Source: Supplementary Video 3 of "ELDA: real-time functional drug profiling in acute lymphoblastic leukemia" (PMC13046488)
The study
The authors culture human acute lymphoblastic leukemia (ALL) cells, expanded in mice from paediatric patients, with a few TERT-immortalised human mesenchymal stromal cells (T-MSCs) in a collagen matrix in 384-well plates. They add drugs and follow cell viability by time-lapse microscopy without dyes.

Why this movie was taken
It is an example well treated with idarubicin at 0.2 µM, added before imaging. Single panel, transmitted light (bright-field/phase contrast), 5× objective. About 4,000 ALL cells and 100 T-MSCs are seeded per well. Non-adherent ALL cells look lens-like, with a bright centre and dark outline. Red is not a stain: it is a software overlay marking membrane movement over a six-image (3 h) window, used to score ALL cells as live. Moving stromal cells, or cells they push, can also be coloured red. The assay takes one image every 30 min for up to 96 h; this file has 190 frames. No clock or scale bar; "clideo.com" is a watermark. The patient sample is not stated.

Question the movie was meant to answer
How do the ALL cells and the T-MSCs each behave over time at this drug concentration?

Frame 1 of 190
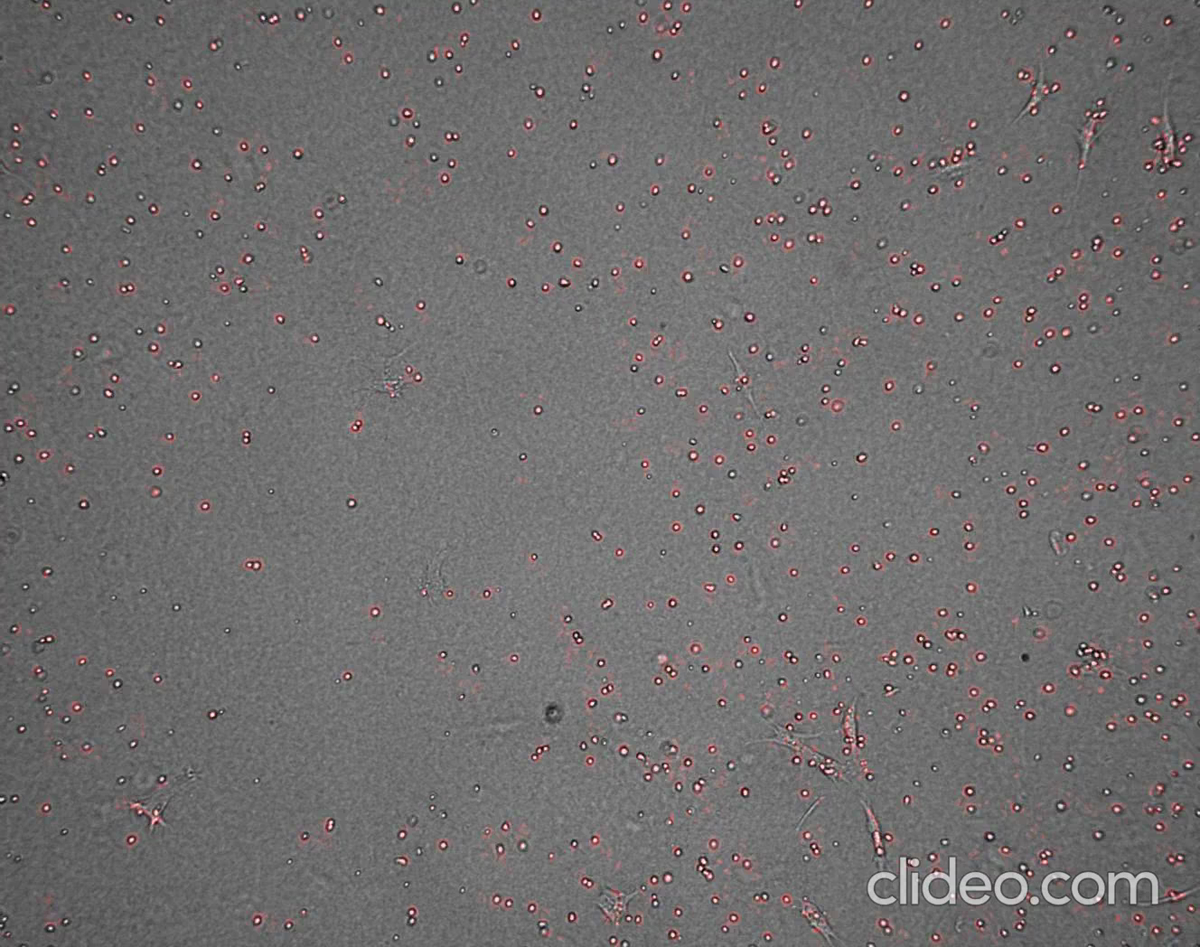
This is a pared-down bone marrow niche: leukaemic lymphoblasts suspended in collagen among a few mesenchymal stromal cells. The lymphoblasts are round and non-adherent, so each refracts light like a small lens, while the T-MSCs spread and send out long, thin processes. In marrow, stromal cells hold and protect lymphoblasts through CXCL12 signalling and VCAM-1/integrin adhesion. Here, several lymphoblasts already sit on or against stromal bodies, as on the spindle-shaped pair in the close-up, though contact alone does not prove adhesion.

The experiment asks which cell type withstands idarubicin. This anthracycline intercalates into DNA and traps topoisomerase II on cut strands; the resulting double-strand breaks typically drive lymphoblasts into apoptosis, whereas slowly dividing stromal cells often survive longer.

At this point most lymphoblasts still appear alive: they are intact and refractile, and the motion overlay rings many of them, reporting active membranes. Others lack the overlay, and smaller, dimmer bodies lie among them, probably cells that were already dead or quiet, or fragments. The T-MSCs are spread and partly marked as moving. Because the drug was added beforehand, this is an early treated state, not an untreated baseline; DNA damage may have begun without yet changing cell shape.

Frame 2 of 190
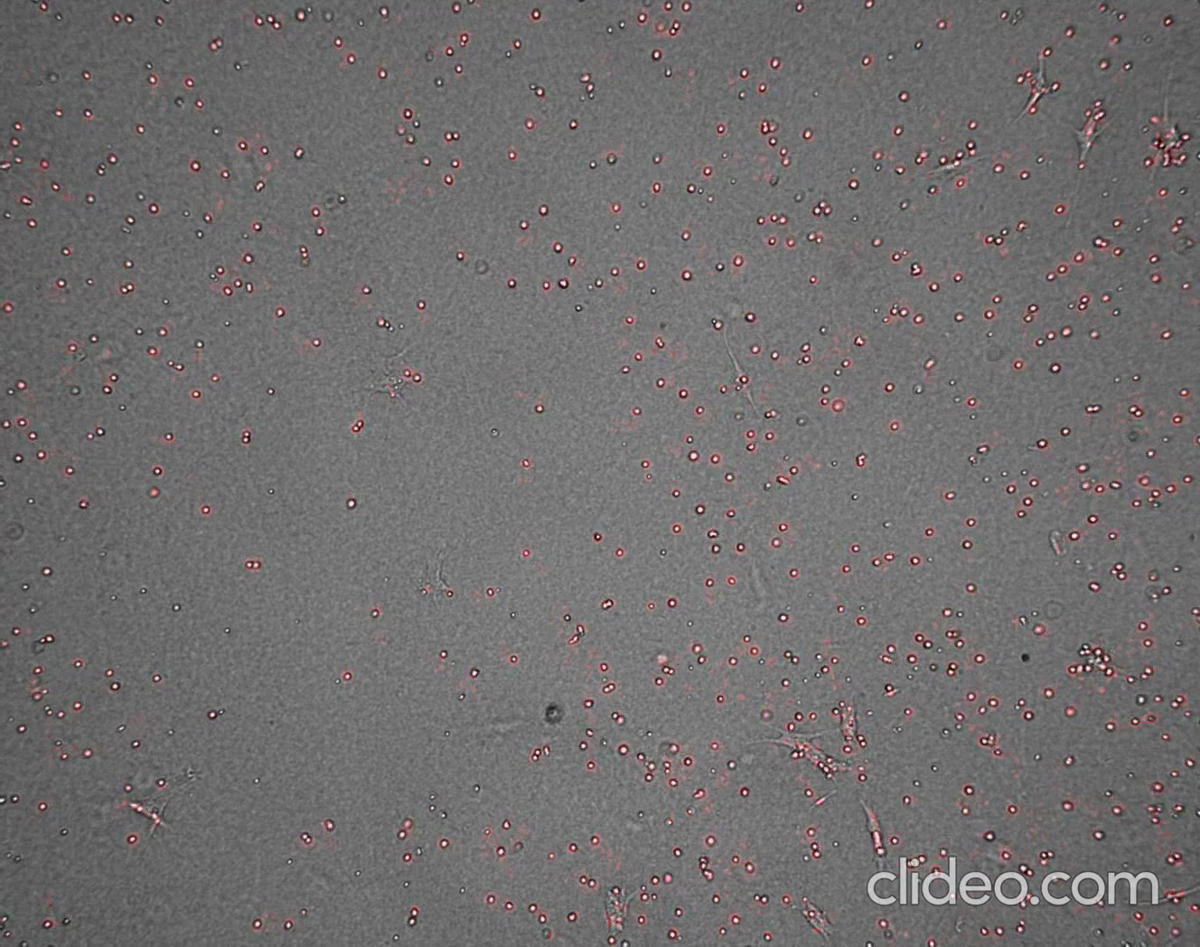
Over this half-hour the T-MSCs remodel while the lymphoblasts show no population-wide loss, so any idarubicin damage has not yet produced widespread visible death. The thin spindle below the stromal pair draws in to a shorter, thicker shape, its upright neighbour loses its tapered tip, and another T-MSC near the lower edge changes from stellate to elongated. Retraction in some cells alongside extension in another fits ordinary migration, probably driven by actomyosin contraction and turnover of adhesions to the collagen, better than a shared toxic collapse, though early drug stress cannot be excluded.

Most lymphoblasts remain refractile and shift only slightly. Those touching stromal cells rearrange more, including the cluster to the right of the pair, either through their own motility or because the stromal cells drag them. Many still carry the motion overlay, but its 3 h window would largely hide a sudden stop between consecutive images.

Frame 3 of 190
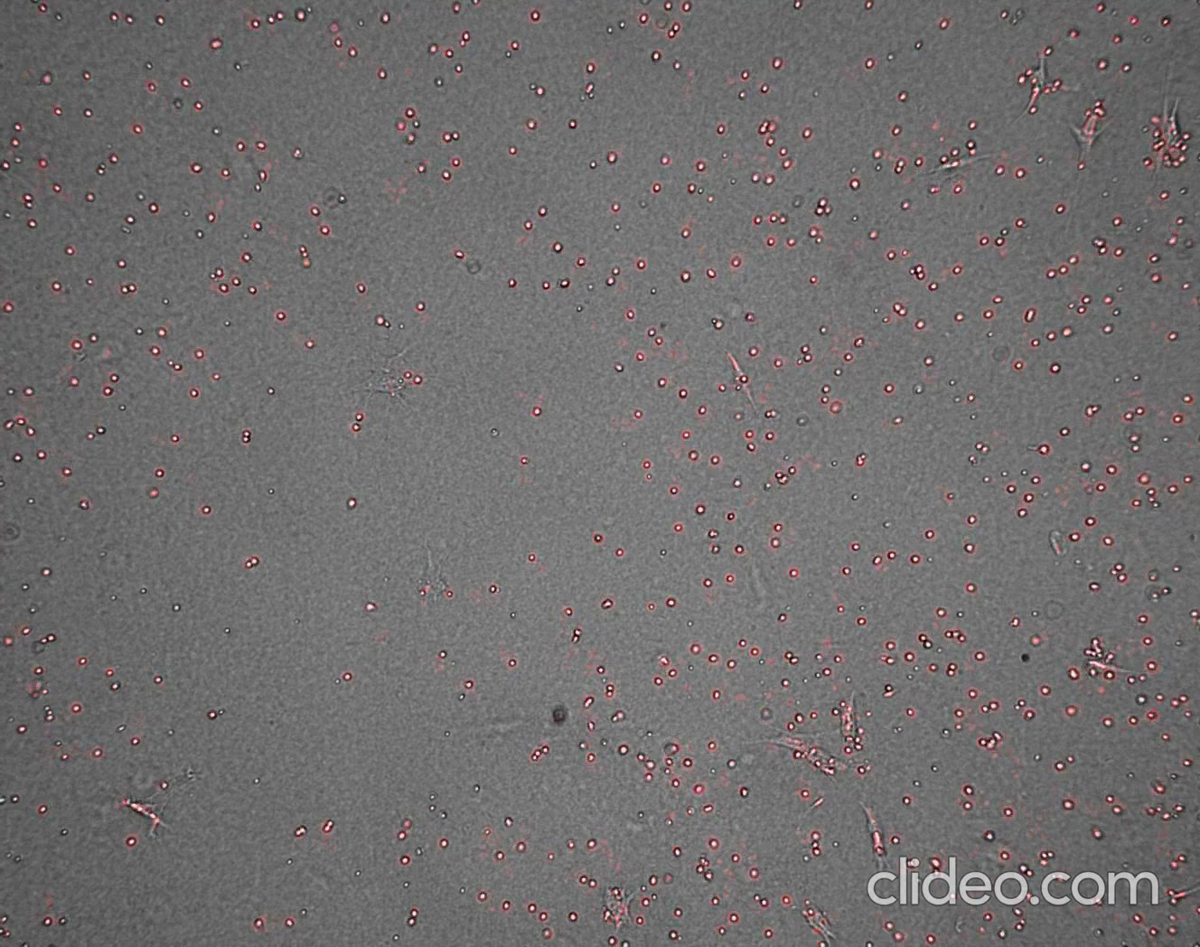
The T-MSCs keep changing shape under drug, and the lymphoblasts touching them are rearranged, while the leukaemic population still shows no general loss. In the lymphoblast cluster near the right edge, a stromal body that was hard to make out among the round cells now lies as a bright spindle with a thin process pointing away, and its attached lymphoblasts have shifted around it. Farther toward the centre, the long, faint T-MSC has become thicker and more refractile at its upper end. Both changes fit cytoskeletal contraction and repolarisation during migration, and the lymphoblasts are probably carried or pushed, so the motion overlay there cannot be credited to them alone.

Away from stroma, most lymphoblasts stay intact and refractile, with small displacements and some changes between oval and round outlines. Any topoisomerase II damage is therefore not yet visible as widespread death.

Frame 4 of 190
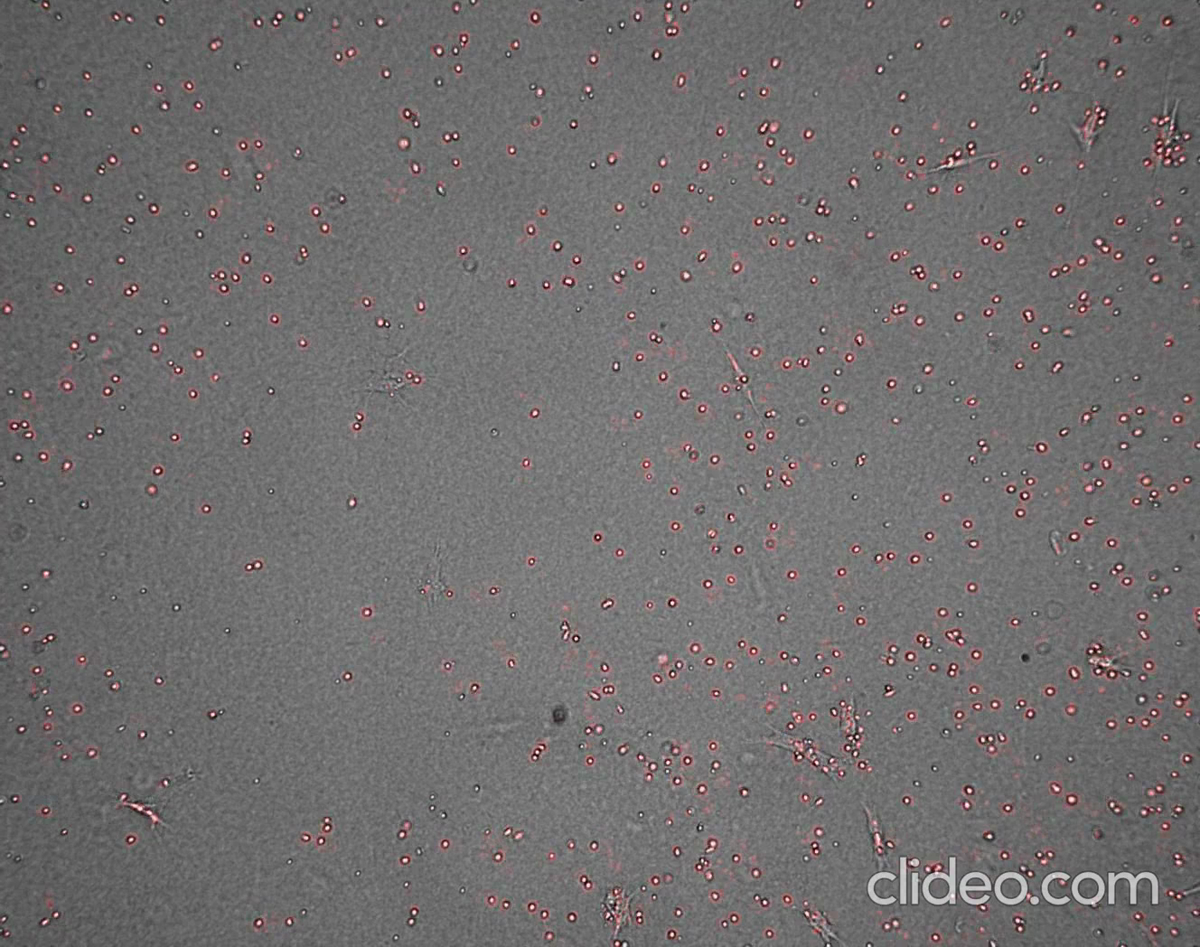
The T-MSCs are still remodelling, and the lymphoblasts show no broad loss 1.5 h into imaging, so idarubicin has not visibly separated the two cell types. In the right-hand stromal–lymphoblast cluster, the compact, bright spindle of the previous image has become broader and more ragged, with its attached lymphoblasts rearranged around it. That quick reversal fits cycles of contraction and re-spreading, probably through actomyosin tension and adhesion turnover, better than progressive toxic rounding. The T-MSC farther up has become more refractile along its length, while the lone spindle near the centre keeps its extended shape.

Some lymphoblasts away from the stromal bodies also change their spacing: a tight group to the right of the stromal pair has loosened into separate round cells. This is probably their own crawling rather than yielding collagen, because neighbouring cells step in unrelated directions while the unmarked bodies among them stay put. Most remain intact and refractile, so any DNA damage has yet to become widespread visible death, and it has not yet stopped locomotion.

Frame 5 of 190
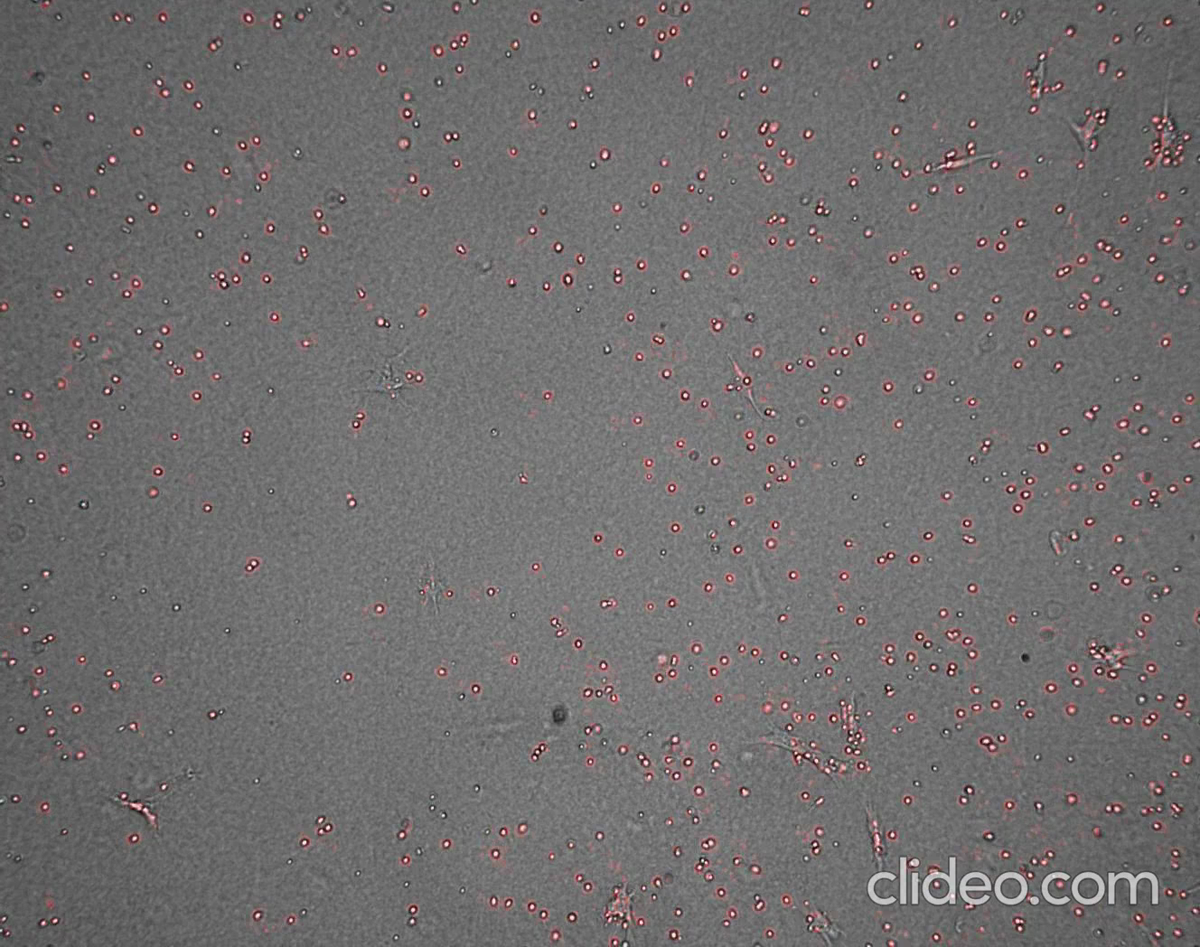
The T-MSCs keep migrating and reshaping 2 h into imaging, and the lymphoblasts still show no broad loss. The lone spindle near the centre has shifted slightly along its axis and thickened around its middle, while still carrying a lymphoblast there. That fits the cell body moving forward within an elongated cell, driven by actomyosin tension, rather than rounding up from toxicity. In the upper right, one T-MSC and its attached lymphoblasts have drawn into a more elongated, upright line, and the cluster near the right edge has lengthened again after its ragged phase.

Free lymphoblasts crawl short distances: a small group right of the stromal pair has tightened until two cells nearly overlap, while another nearby has loosened slightly. Shifts in both directions beside motionless, unmarked bodies point to individual motility rather than matrix yielding or collective attraction. About one marked cell in ten has now ended at least a full cell diameter from where it began, although most have gone less far. Most cells stay refractile and outlined by the overlay, so membrane activity persists, although this does not exclude DNA damage already accumulating.

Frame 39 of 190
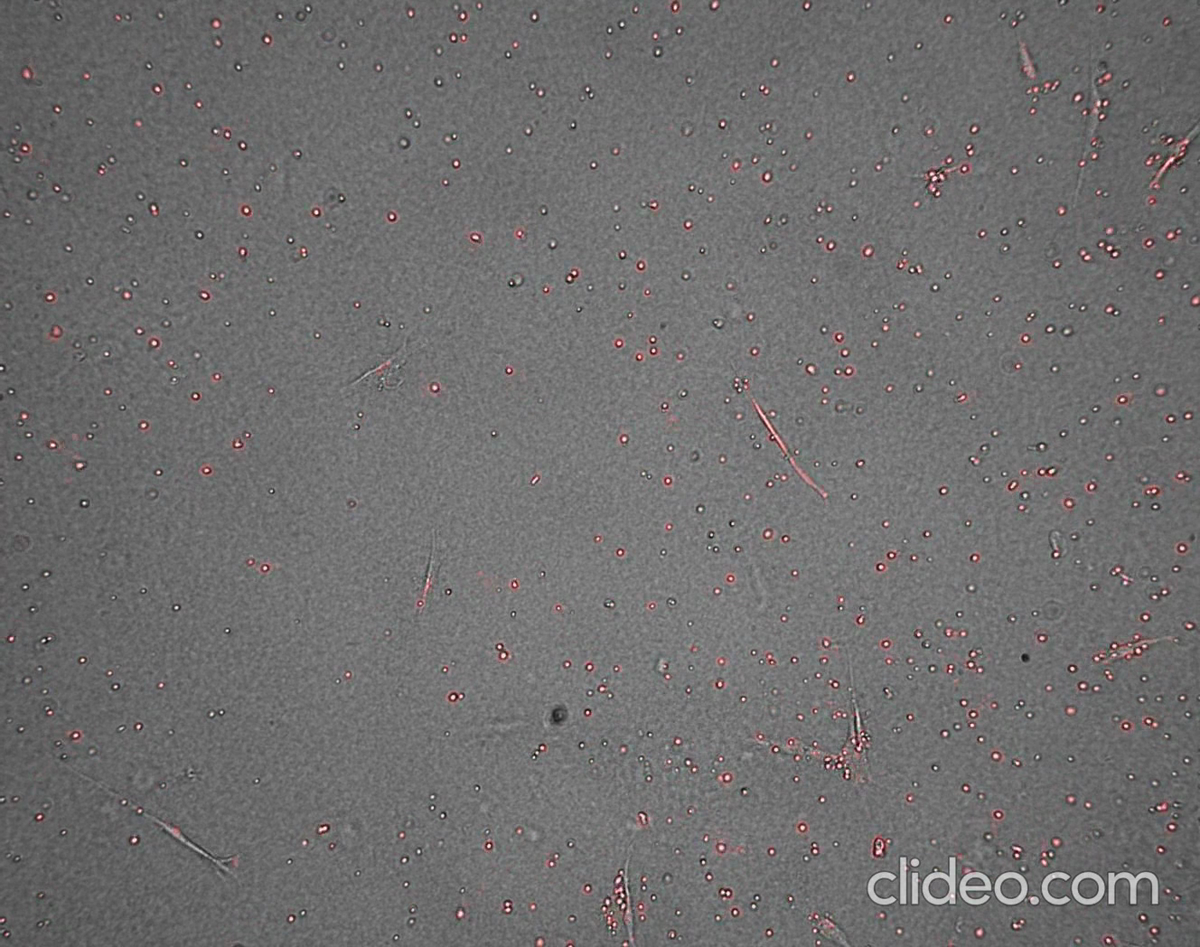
By 19 h most lymphoblasts have stopped crawling and many have probably died, while most T-MSCs remain spread and motile. The share of round bodies that relocate by more than half a cell width within 3 h has fallen from over a third to about a tenth, most of it in the first 10 h. The motion overlay falls more slowly, from about four in five bodies to half, so cells probably lose locomotion before their last membrane movements. The still bodies are smaller and dimmer, held in place by the collagen. Shrinkage with loss of movement fits apoptosis, probably as unrepaired topoisomerase II breaks activate p53 and the mitochondrial caspase pathway, though bright-field cannot identify the route. The staggered loss suggests differences in cell-cycle stage or repair capacity.

Most T-MSCs have instead lengthened. The lone central spindle is nearly twice as long and has drawn away from the lymphoblasts at its upper end; the lower-left and mid-left cells are now slender, showing working adhesion and cytoskeleton. Sparing is already incomplete: the tapered T-MSC below the stromal pair lost its long process at about 11 h and by 18.5 h had shrunk to a compact, dark-rimmed body, probably dying. Lymphoblasts clustered on the stromal pair keep the overlay, which could mean stromal protection or simply being pushed.

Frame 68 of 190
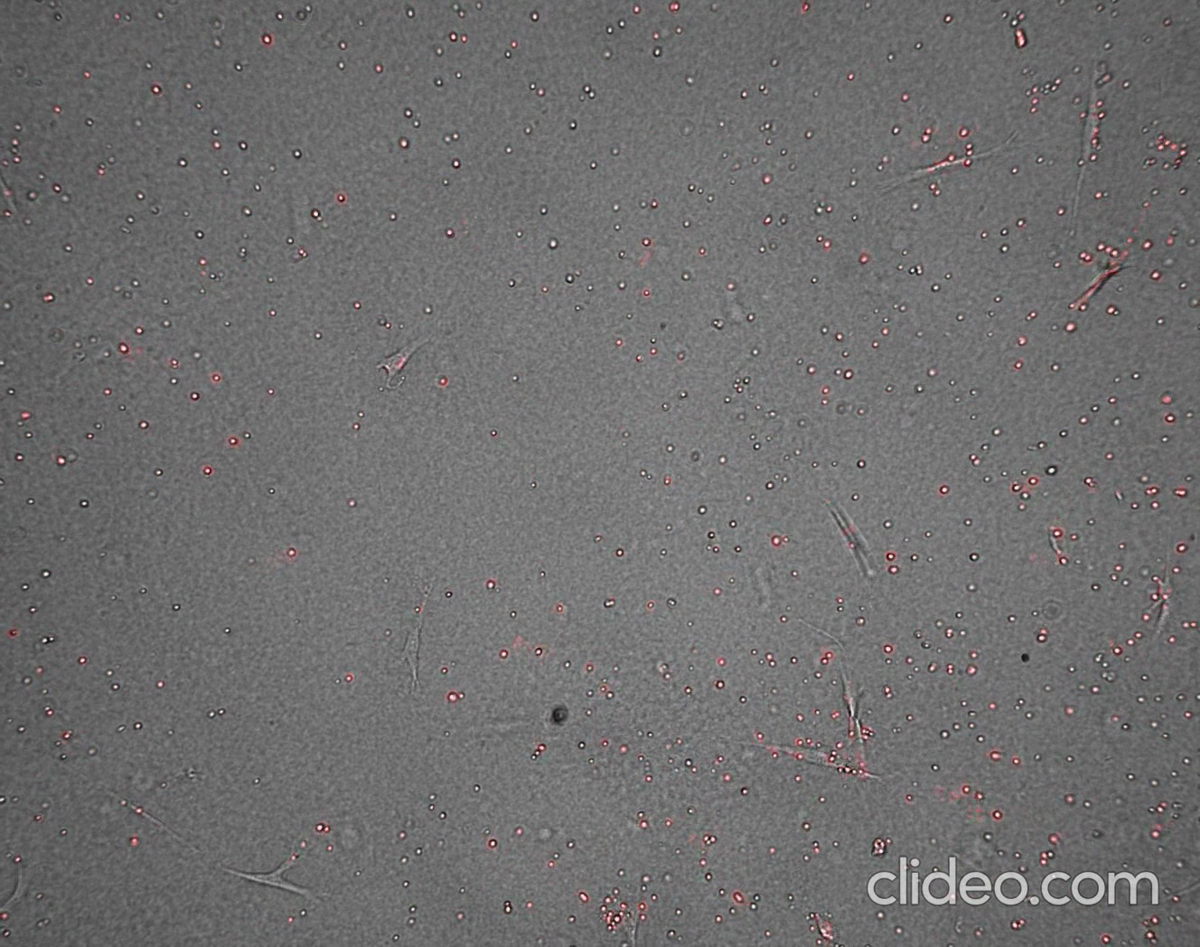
By 33.5 h the leukaemic population has lost further activity, more gradually than before, while most T-MSCs go on migrating. The motion overlay now marks about two in five lymphoblasts, down from half at 19 h, and almost none crawl any more; those that lost it remain in almost the same places and their number has not fallen, so death here probably leaves inert bodies trapped in collagen rather than cleared cells. Many still look lens-like, but the unmarked ones are clearly smaller than the restless cells of the first hours, so shrinkage and stillness agree. This gradual loss fits cells reaching an apoptotic threshold at different times.

The central T-MSC has travelled along its axis and now appears broader with paired edges, probably one cell leaving the focal plane. Lymphoblasts left near its former upper end are unmarked, while a pair beside its new lower end is marked, which favours pushing over lasting stromal protection. The upper-right stromal cell has spread from its lymphoblast cluster into a long spindle, and the lower-left cell has moved and branched, so adhesion and contractility persist. A second T-MSC has failed, however: the one nearest the upper edge contracted from a spindle to a short, bright rod within a single half-hour at 28.5 h and has not re-spread, which fits death better than migration.

